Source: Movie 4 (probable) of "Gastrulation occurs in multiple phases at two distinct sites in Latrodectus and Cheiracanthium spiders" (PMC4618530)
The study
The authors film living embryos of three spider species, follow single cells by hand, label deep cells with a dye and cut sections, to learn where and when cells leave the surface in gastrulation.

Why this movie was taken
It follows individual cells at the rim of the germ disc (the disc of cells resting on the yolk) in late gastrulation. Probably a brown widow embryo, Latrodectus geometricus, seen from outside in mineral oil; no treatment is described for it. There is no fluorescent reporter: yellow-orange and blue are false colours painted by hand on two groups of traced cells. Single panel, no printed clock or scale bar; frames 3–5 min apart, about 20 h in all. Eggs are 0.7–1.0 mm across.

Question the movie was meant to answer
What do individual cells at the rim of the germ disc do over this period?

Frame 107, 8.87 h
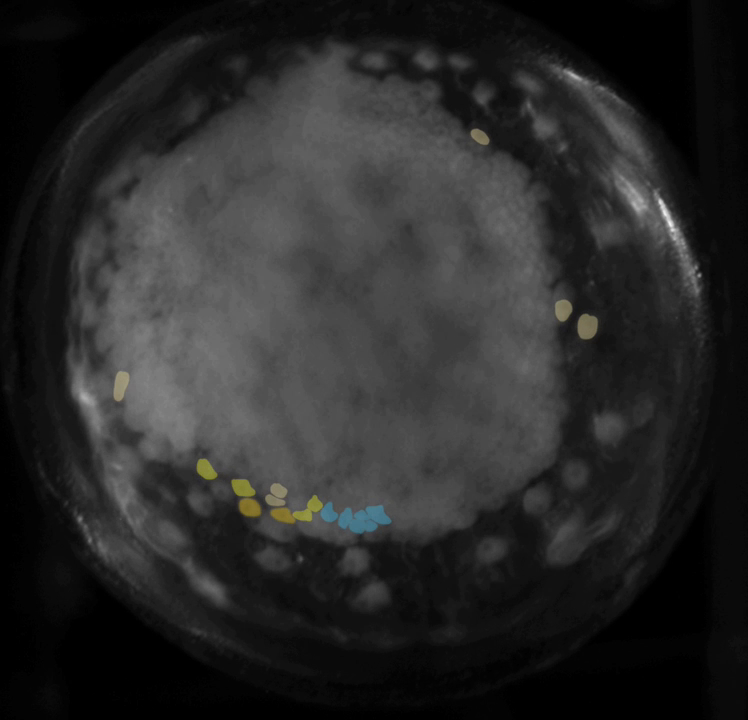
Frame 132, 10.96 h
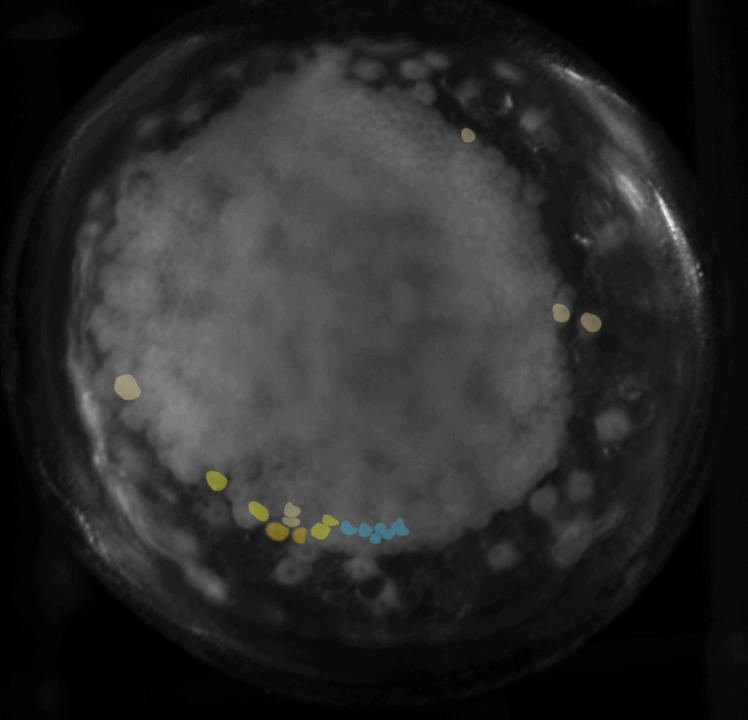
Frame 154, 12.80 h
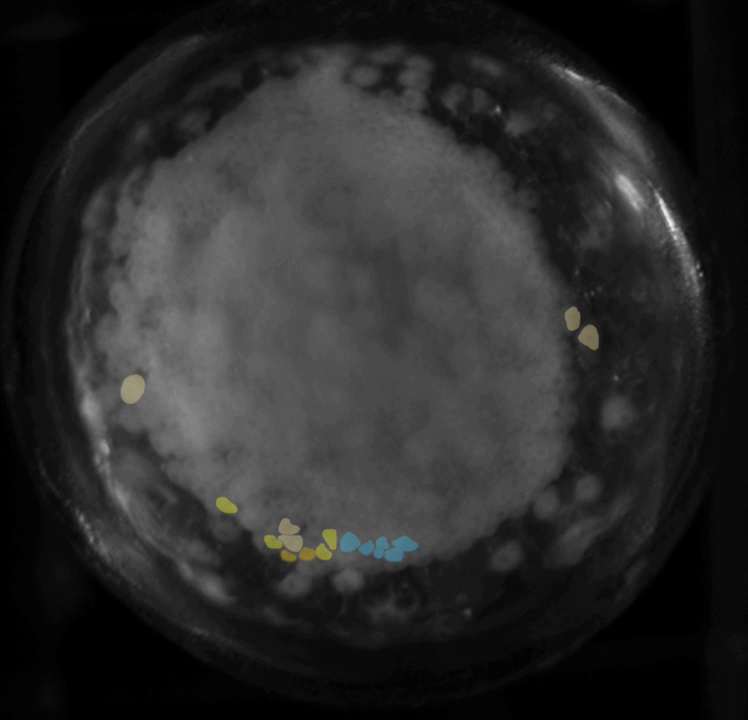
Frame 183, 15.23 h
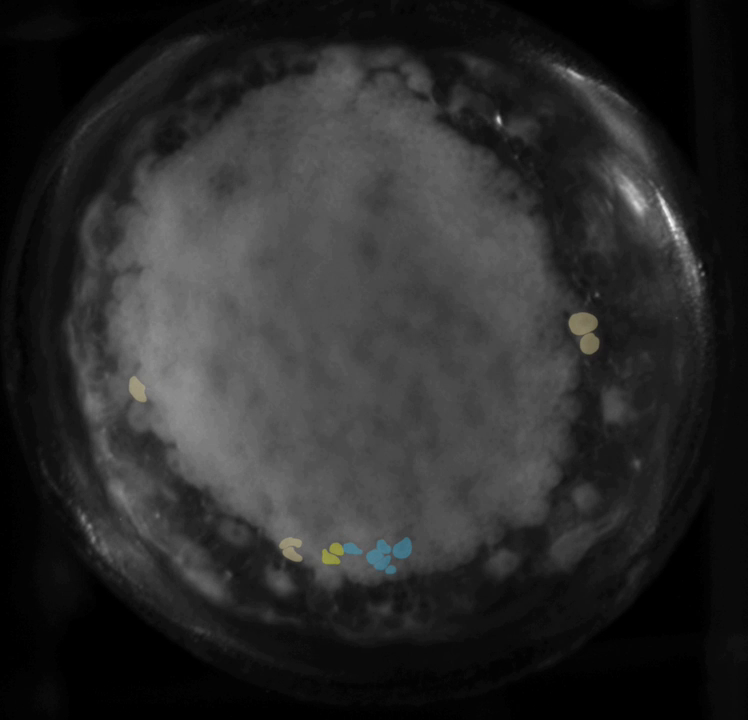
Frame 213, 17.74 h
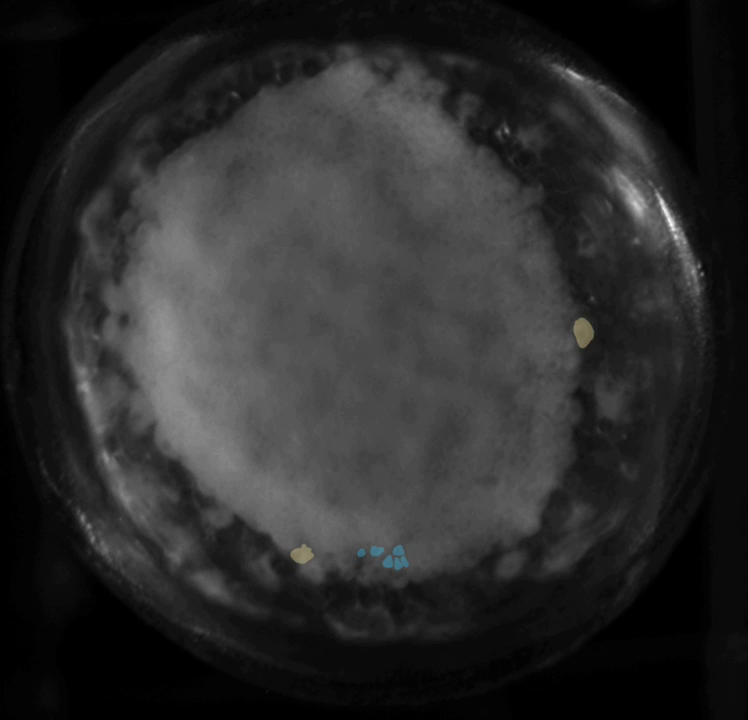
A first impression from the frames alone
A cell stranded outside the disc border rejoins its partner at the rim and then sinks. Seen: the pair starts lined up along the rim. By about 8.5-11 h its axis has swung nearly perpendicular to the rim, with one cell at the disc edge and the other out on the yolk side. It then swings back and the two cells touch by about 15 h. The yolk-side cell is the first of the two to be lost, about 17.2 h, nearly three hours before its disc-side partner. Inference: cells just outside the apparent border may be recruited to the disc and internalized, so the line between embryonic and extra-embryonic cells may be leaky here. The partner could be guiding it by adhesion, or an advancing edge could simply have picked it up.

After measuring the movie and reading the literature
Overtaken cell at spider disc edge sinks
In one brown widow embryo, one traced cell that began at the edge of the germ disc was displaced onto the yolk side, was approached by the spreading disc edge, and then disappeared at that edge, much as cells of a related house spider were already reported to do.

Two tests the stronger claims need cannot be run: membrane imaging, for contact between the cells, and depth imaging, for sinking. Disappearance here means that the authors' hand-painted outline vanishes.

The movie matches Lg embryo 1 of Fig. 6 and is therefore Movie 4. The movement is real in one pair of one embryo. The pair begins along the rim, swings out and swings back, far beyond tracing scatter. Measured against the tilted rim the peak is 63 degrees, and only 14 frames exceed 60, so 'nearly perpendicular' is generous. The cell lies up to 23 pixels from the edge by one measure and 17 by another. The outlines touch by about 15 h; the outer cell is gone about 17.1 h and its partner about 19.8 h.

The reading needs narrowing. The cell was not originally outside: it began on the rim line. It was displaced by about 26 pixels while the edge hardly moved. The edge then advanced 14 pixels while the cell crept slightly further out. Only later did the cell move in, by 11.5 pixels, with the edge still. So an advancing edge explains most of the closure but not the last step, whose cause is untested. Partner guidance is possible but unsupported: the cells were apart before and during the excursion.

A comparison inside the movie speaks against any general rule. Of four isolated painted rim cells, only this one makes a detour; the top-right cell hugs the edge until it vanishes, and the left cell does so by eye. No lower-left chain cell is clearly separated from the disc, though some sit on its outer side. None of three L. mactans movies shows the detour, and only one follows a rim cell to its loss.

Apparent isolation also need not mean detachment. In Parasteatoda the blastoderm is contiguous and bright field shows only nuclei with nearby cytoplasm. Faint grey material beside this cell is compatible with that but proves nothing.

The source paper prints the pair at these stages and arrows both cells as future internalizers, without discussing the detour in the text read; Lg embryo 2 shows no evident equivalent in its stills. Its model draws prospective mesendoderm outside the disc. The nearest published result is in Parasteatoda: cells that were not part of the disc approach the rim and internalize beneath it, before rim cells do. What remains is a single Latrodectus case in which a rim cell was displaced outward first. I score it low.

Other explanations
Probabilities for mutually exclusive main accounts.
1. Active recruitment of a cell across a leaky border (15%). For: final inward step; known in Parasteatoda. Against: this cell began at the rim, so 0 of 1 cells here shows an originally outside cell entering.
2. A thin clear disc margin covered the cell throughout (10%). For: only nucleus and perinuclear cytoplasm show in bright field, and extra-embryonic cells have thin margins; faint grey material near the cell at frames 100-142. Against: neighbouring disc cells end sharply. Needs membrane imaging; not available.
3. Partner guides it by adhesion (5%). For: outlines meet before the inward step. Against: 25 px apart at first, 14 px at the outermost stage. Needs membrane imaging or ablation.
4. Tracing, focus or identity error, including sliding beneath the partner rather than into the disc (5%). For: hand-painted; outlines touch from about frame 165 and slivers hug the partner. Against: outlines are separate during the swing; relative measures do not depend on drift.

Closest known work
Nearest: PMC9535882 (opened), Parasteatoda tepidariorum, same family. Live nuclear tracking shows cells that were not part of the germ disc approaching its rim and internalizing beneath it (Phase 1), then rim cells internalizing (Phase 2). Same: the final route from outside to under the edge. Left as new: in 1 L. geometricus pair, a cell first at the rim goes out and comes back; not found in the passages read.
PMC4982120 (opened), P. tepidariorum: contiguous blastoderm, thin-margined extra-embryonic cells, only nucleus plus perinuclear cytoplasm visible in bright field. Bears on apparent isolation; does not describe rim internalization in the passages read.
PMC4618530 (source, opened): rim ingression; prints this pair without comment on the detour.

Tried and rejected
Whole-frame chained registration accumulated 33 px from tissue movement and was dropped for shell strips. The fixed-row edge detector was noisy, and the edge in the pair's own row is contaminated by paint, so the edge just below the pair was used. A first run on other rim cells had wrong seeds and returned nothing; rerun in a check. There the radial measure works for the top-right cell (never more than 5 px outside, at frame 1, then -1 to -17) but gives implausible values of -20 to -50 px on the left and lower left because of the brightness gradient, so those cells were judged by eye. In a check the tracker for the disc-side cell jumps to the merged outlines or the outer cell from about frame 73, so its later values were not used. Painted area was rejected as evidence of sinking: it also falls and recovers in the disc-side cell.

